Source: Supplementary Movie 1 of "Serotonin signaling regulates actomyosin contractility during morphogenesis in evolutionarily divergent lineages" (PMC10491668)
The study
The authors ask whether serotonin and its G protein-coupled receptors have a role in tissue movements and cell mechanics in early embryos, mainly in Drosophila during axis (germ-band) extension, and also in chick.

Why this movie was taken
It is the whole-embryo view of receptor mutants, used to follow axis extension at tissue scale. Three living Drosophila embryos are stacked: wild type (top, yw), 5HT2A-/- null mutant (middle) and 5HT2B-/- null mutant (bottom); the mutant embryos come from mutant mothers and fathers. Imaging is differential interference contrast (transmitted light), so there is no fluorescent marker and grey levels report no particular molecule. Anterior (A) is left, posterior (P) right, dorsal (D) up, ventral (V) down. One frame per minute; the printed clock (hr:min) runs from 00:00 to 00:57. The printed scale bar reads 10 µm, which looks too small for whole fly embryos (usually about 0.5 mm long), so treat it with caution.

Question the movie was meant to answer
How do the course and timing of axis extension compare among wild-type, 5HT2A mutant and 5HT2B mutant embryos?

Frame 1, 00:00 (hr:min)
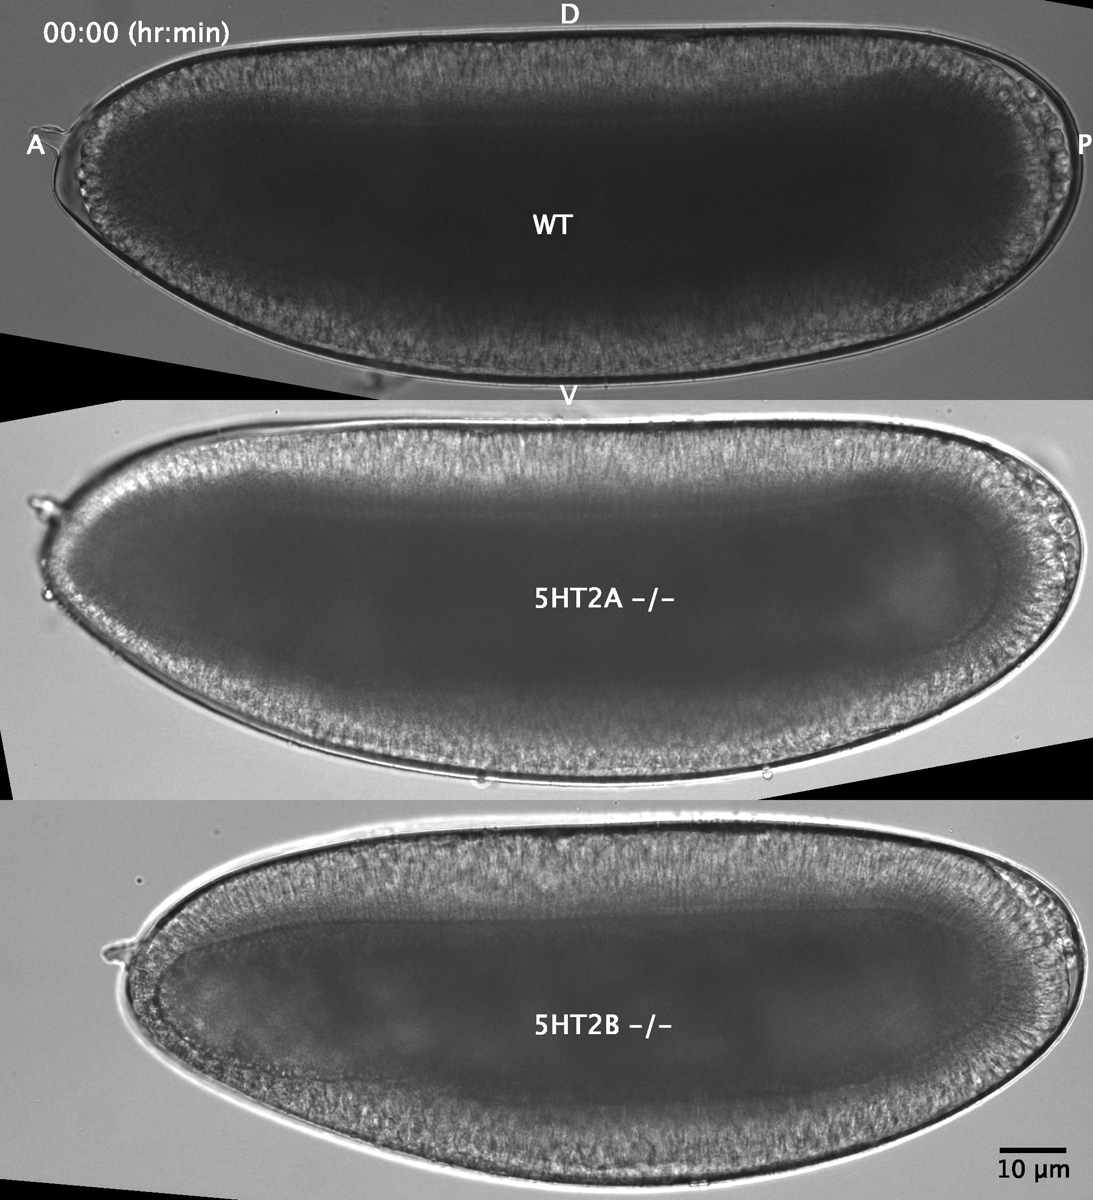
Each embryo is a single epithelium wrapped around yolk, about to turn from a simple shell into a layered, elongating body. The three look closely matched, at late cellularisation or the brink of gastrulation: tall, radially striped columnar cells surround the opaque yolk, round pole cells (germline precursors) still sit at or just dorsal to the posterior pole, and no cephalic furrow or deep posterior fold is evident. Both mutants have therefore built a blastoderm of normal appearance, so any later defect is unlikely to reflect gross failure of cellularisation.

In wild-type embryos, it is known that the germ band, the ventrolateral trunk tissue, then narrows dorsoventrally and lengthens along the head-tail axis. Its cells intercalate as Myosin II shortens junctions between anterior and posterior neighbours, while the invaginating posterior midgut pulls from behind. Confined by the vitelline membrane, the extending tissue curls round the posterior pole and runs forward along the dorsal side, carrying the pole cells, which make a convenient marker of progress.

Serotonin receptors are G protein-coupled and could tune this contractility through Rho signalling. The experiment asks whether losing 5HT2A or 5HT2B alters the onset, speed or extent of extension. Transmitted light shows tissue movement here, but not myosin or receptor activity.

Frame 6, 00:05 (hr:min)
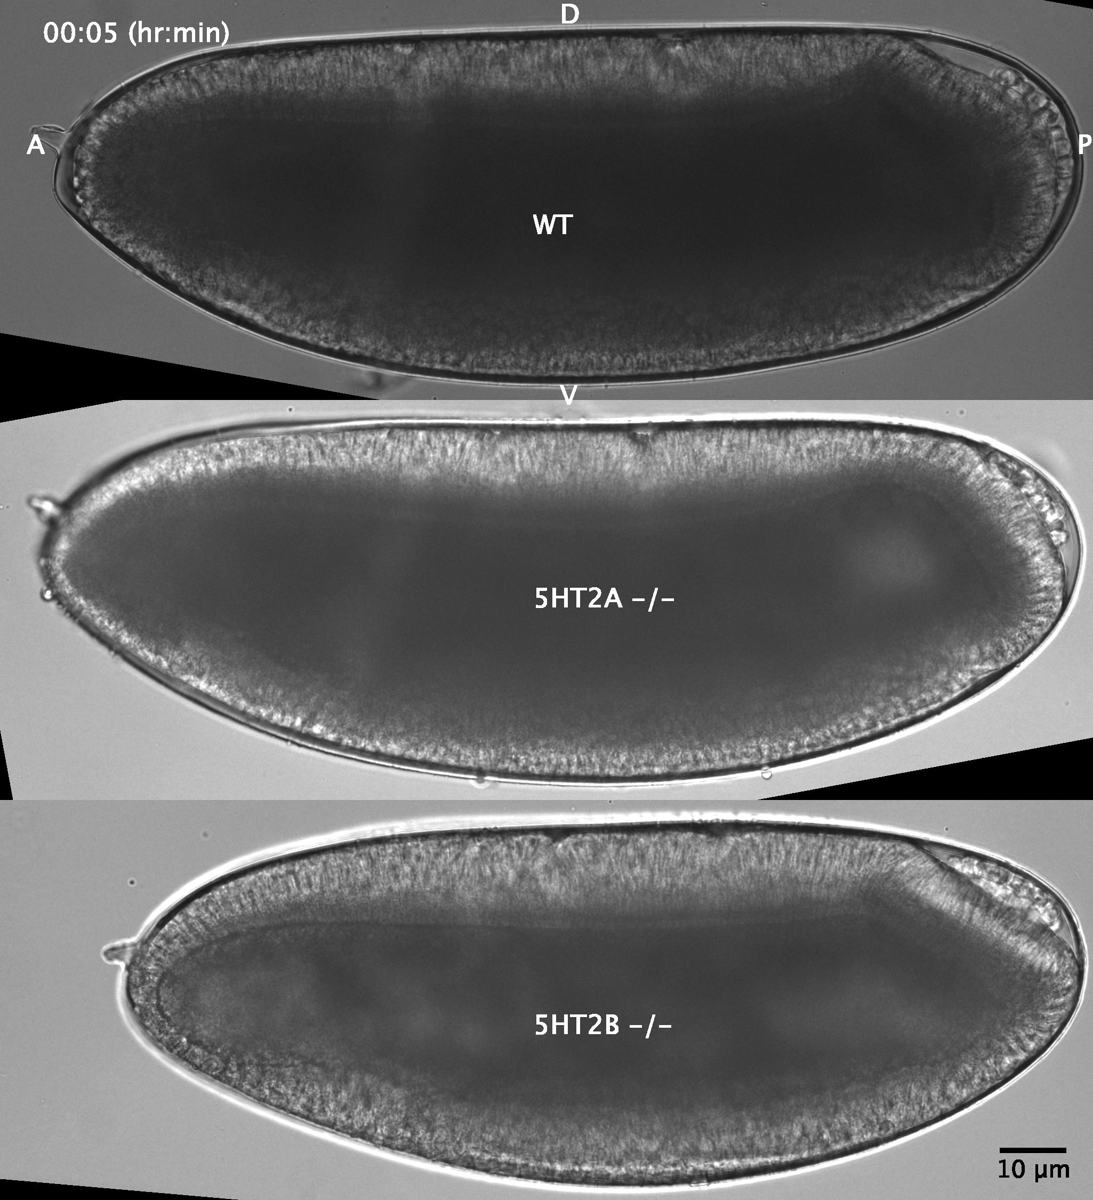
Gastrulation has begun in all three embryos, and both mutants can start folding. The posterior epithelium is turning from a rounded cap into a flattened plate that tilts dorsally and carries the pole cells with it. The plate draws away from the vitelline membrane, leaving the pole cells in a shallow pocket, most clearly in 5HT2B-/-, less in wild type and least in 5HT2A-/-. In wild-type embryos, Fog-driven Rho and Myosin II activity constricts the apices of these posterior midgut cells; the same process is probably acting here.

Small notches in the dorsal surface suggest incipient transverse folds, and a faint pale band crossing the anterior yolk in wild type and 5HT2A-/- probably marks the forming cephalic furrow.

The 5HT2B-/- lead is not yet evidence of faster morphogenesis: its pole cells already lay slightly more dorsally at the start, so it may simply be older. Pole cells have only begun moving, too early to compare extension rates.

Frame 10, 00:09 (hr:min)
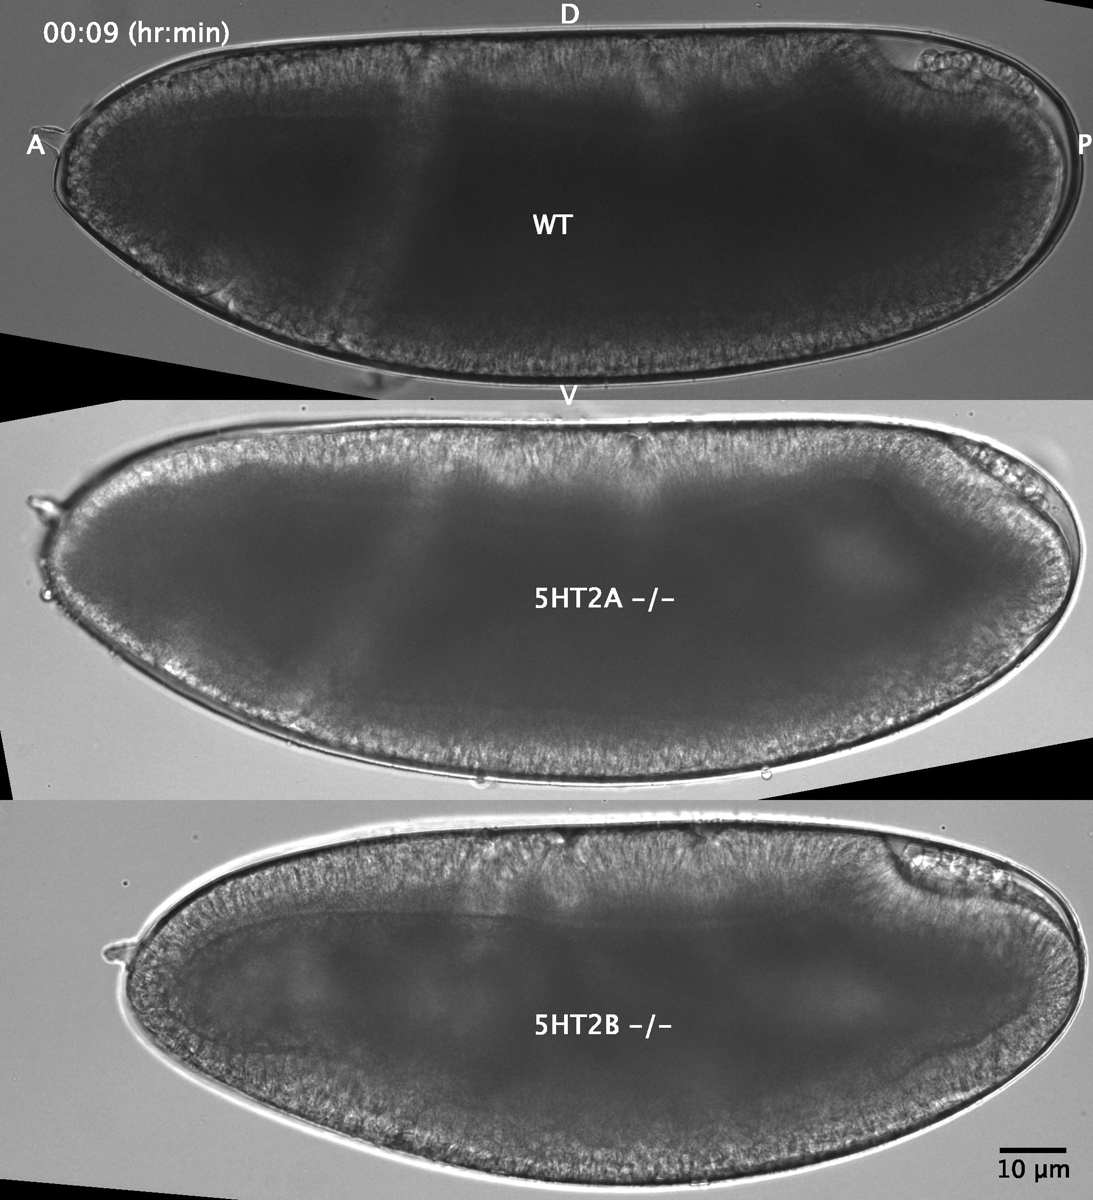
The posterior midgut primordium is now changing from a tilted plate into a cup, and the tissue behind it is starting to move dorsally and forward. In wild type and 5HT2B-/-, a steep lip forms at the plate's anterior edge, with the pole cells sunk behind it. Apical constriction probably deepens this pocket, while germ-band extension may be adding push from behind.

Wild-type pole cells leave the posterior pole and travel furthest over these four minutes, nearly catching 5HT2B-/-, whose early lead therefore looks more like a head start than faster movement. In 5HT2A-/- the plate tilts and its pole cells creep dorsally, but the pocket stays shallow and lipless. This could be slower movement or simply a later start.

The oblique band across the anterior yolk sharpens in wild type and 5HT2A-/-, supporting its reading as the cephalic furrow. Since 5HT2A-/- also deepens its dorsal fold, folding is not generally blocked; the lag is clearest posteriorly. In 5HT2B-/-, paired anterior dorsal folds deepen, but no full band is visible.

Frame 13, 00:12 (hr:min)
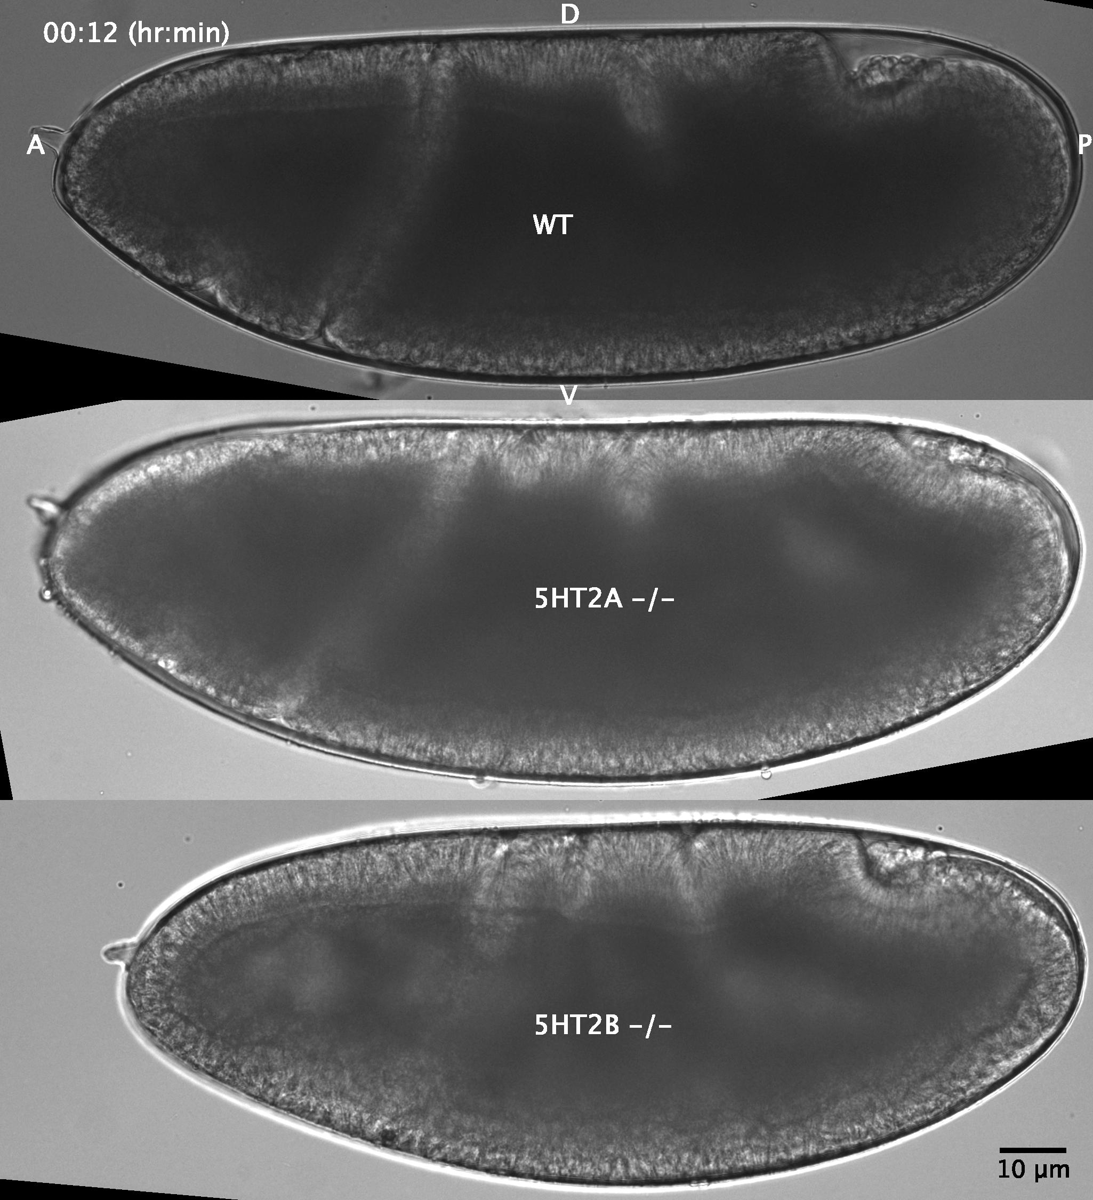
Germ-band extension is now gathering pace in all three embryos, carrying the pole cells forward along the dorsal side. Wild-type pole cells move furthest, about 7% of egg length in three minutes, and draw level with 5HT2B-/-, whose cells cover roughly three quarters of that. The 5HT2B-/- early lead was therefore a head start, and it may now be slower than wild type, though the interval is short. The tissue behind the pole cells rises against the vitelline membrane in both, closing the pocket's rear and crowding the germ cells into a deeper cup, as expected if the midgut invaginates while the germ band pushes from behind.

5HT2A-/- still trails. Its pole cells cover only about two thirds of the wild-type distance, and its ventral trunk cells stream toward the posterior pole at less than half the wild-type speed. But its pole cells move more than twice as fast as in the previous four minutes, and a lip begins to form ahead of them, so it is accelerating. A later start would explain this, although slower extension is not excluded.

The wild-type cephalic furrow cuts deeper, with a clear ventral notch, and its dorsal fold lengthens. In 5HT2B-/-, a short pale band beneath the most anterior fold probably marks a cephalic furrow; the two folds behind it are probably the dorsal transverse folds.

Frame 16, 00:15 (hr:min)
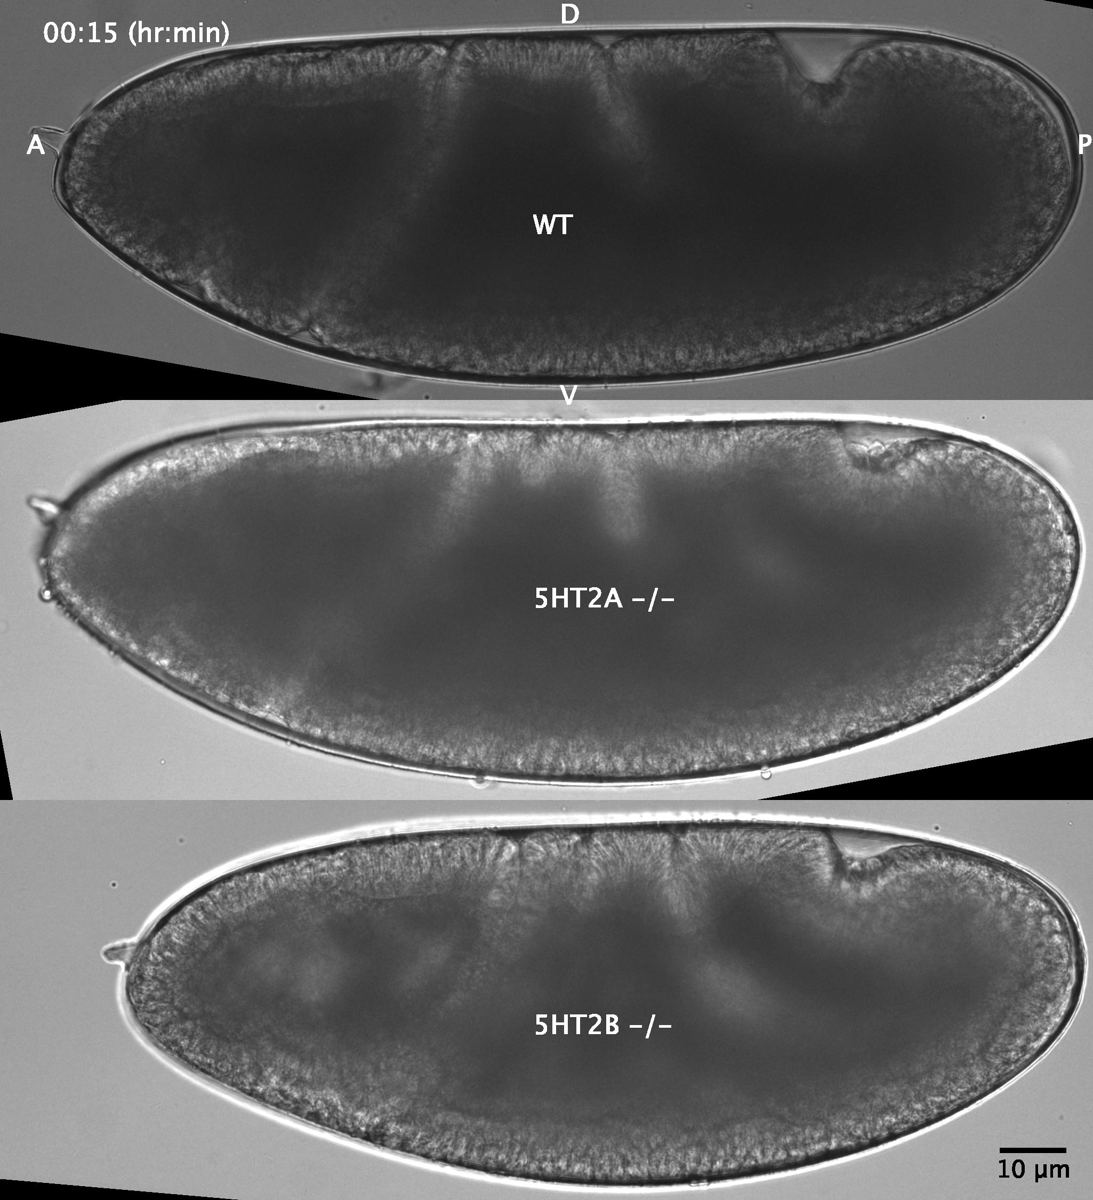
Germ-band extension continues in all three embryos, and 5HT2B-/- is now clearly slow at its front. The lip ahead of its pole cells moves forward only about half as far as in wild type, the second interval in a row in which it trails, so age alone is a less likely explanation. 5HT2A-/- moves its lip about as far as wild type and has nearly caught 5HT2B-/-. Its posterior epithelium rises against the vitelline membrane and its pole cells crowd into a proper cup.

The trunk behind tells a different story for 5HT2A-/-. Ventral cells stream toward the posterior pole at about 3% of egg length per minute in wild type, but at only about 1.6–1.7% in both mutants. The germ band is therefore delivering less tissue in 5HT2A-/- as well as in 5HT2B-/-, even though its lip keeps pace; its trunk is still accelerating, so a late start remains possible.

The wild-type midgut pocket narrows into a deep V and most pole cells drop from view, probably carried inward as it invaginates. The 5HT2B-/- pocket stays shallower and broader, so weaker midgut pull could contribute as well as weaker germ-band push.

In each embryo, the dorsal fold and cephalic furrow draw closer together, as if advancing tissue compresses the dorsal epithelium. The 5HT2B-/- anterior band now extends obliquely into the yolk, supporting its identity as the cephalic furrow.

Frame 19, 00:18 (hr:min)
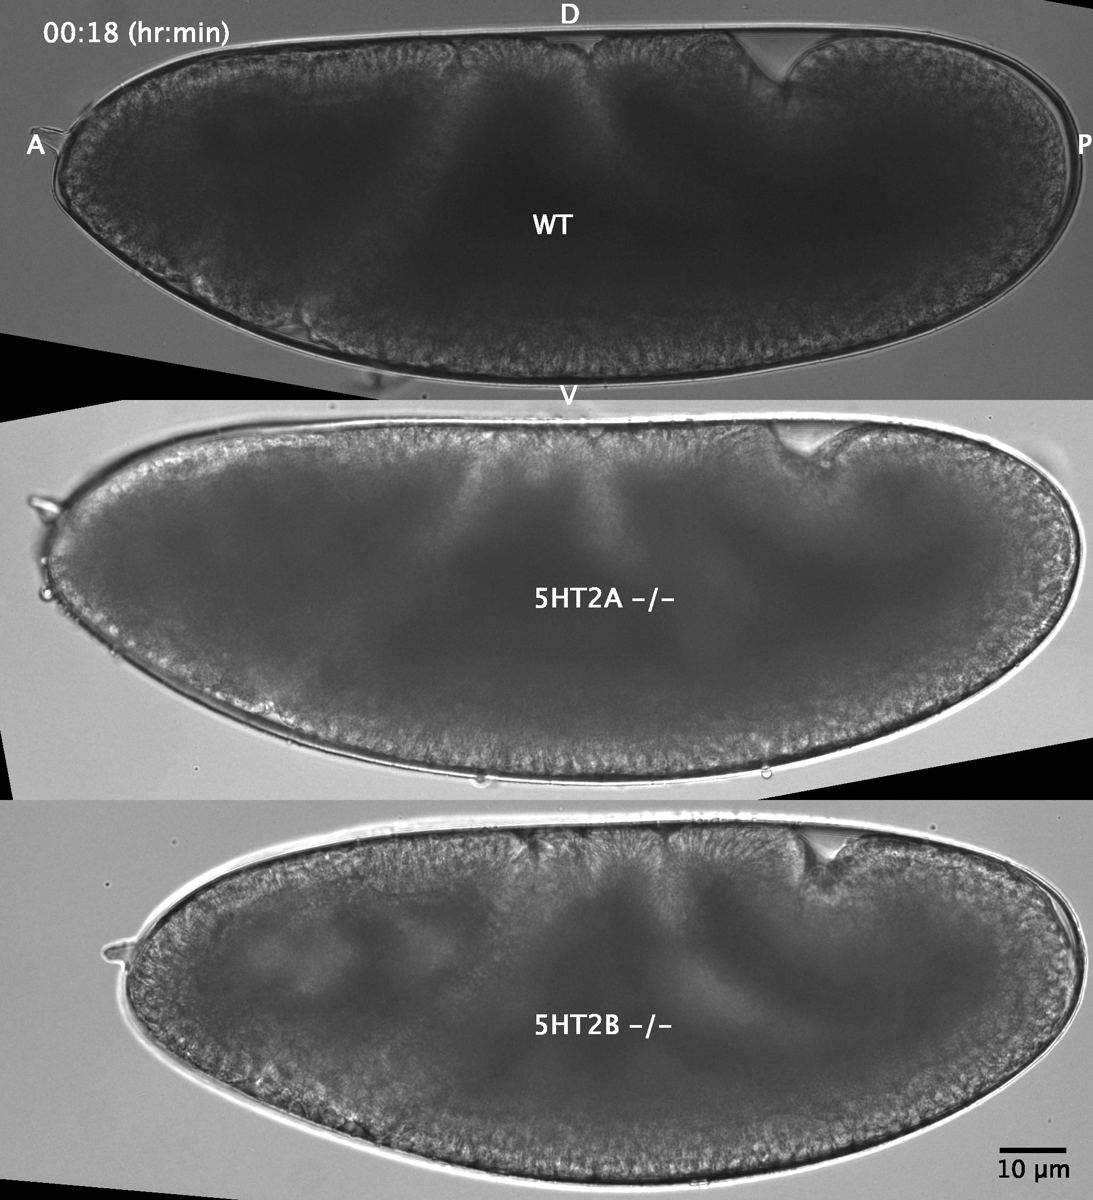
Germ-band extension continues, and 5HT2A-/- is now the fastest embryo. Its midgut lip advances steadily, covering well over one and a half times the wild-type distance and about twice that of 5HT2B-/-. It draws level with 5HT2B-/- or slightly passes it, though wild type remains ahead overall. This supports a late start in 5HT2A-/- rather than an inability to extend; at this stage it is probably in its own rapid phase.

5HT2B-/- is slowest for a third interval, despite its head start. Yet its pocket narrows into a steep V as its pole cells sink, weakening my earlier suggestion that poor invagination explains the lag. Reduced germ-band intercalation is now the more attractive guess, but individual cell rearrangements cannot be followed here.

The 5HT2A-/- pole cells also sink largely from view, so midgut invagination is under way in all three embryos. The dorsal fold shifts toward the head in each, least in 5HT2B-/-, as expected if the advancing germ band compresses the dorsal epithelium.

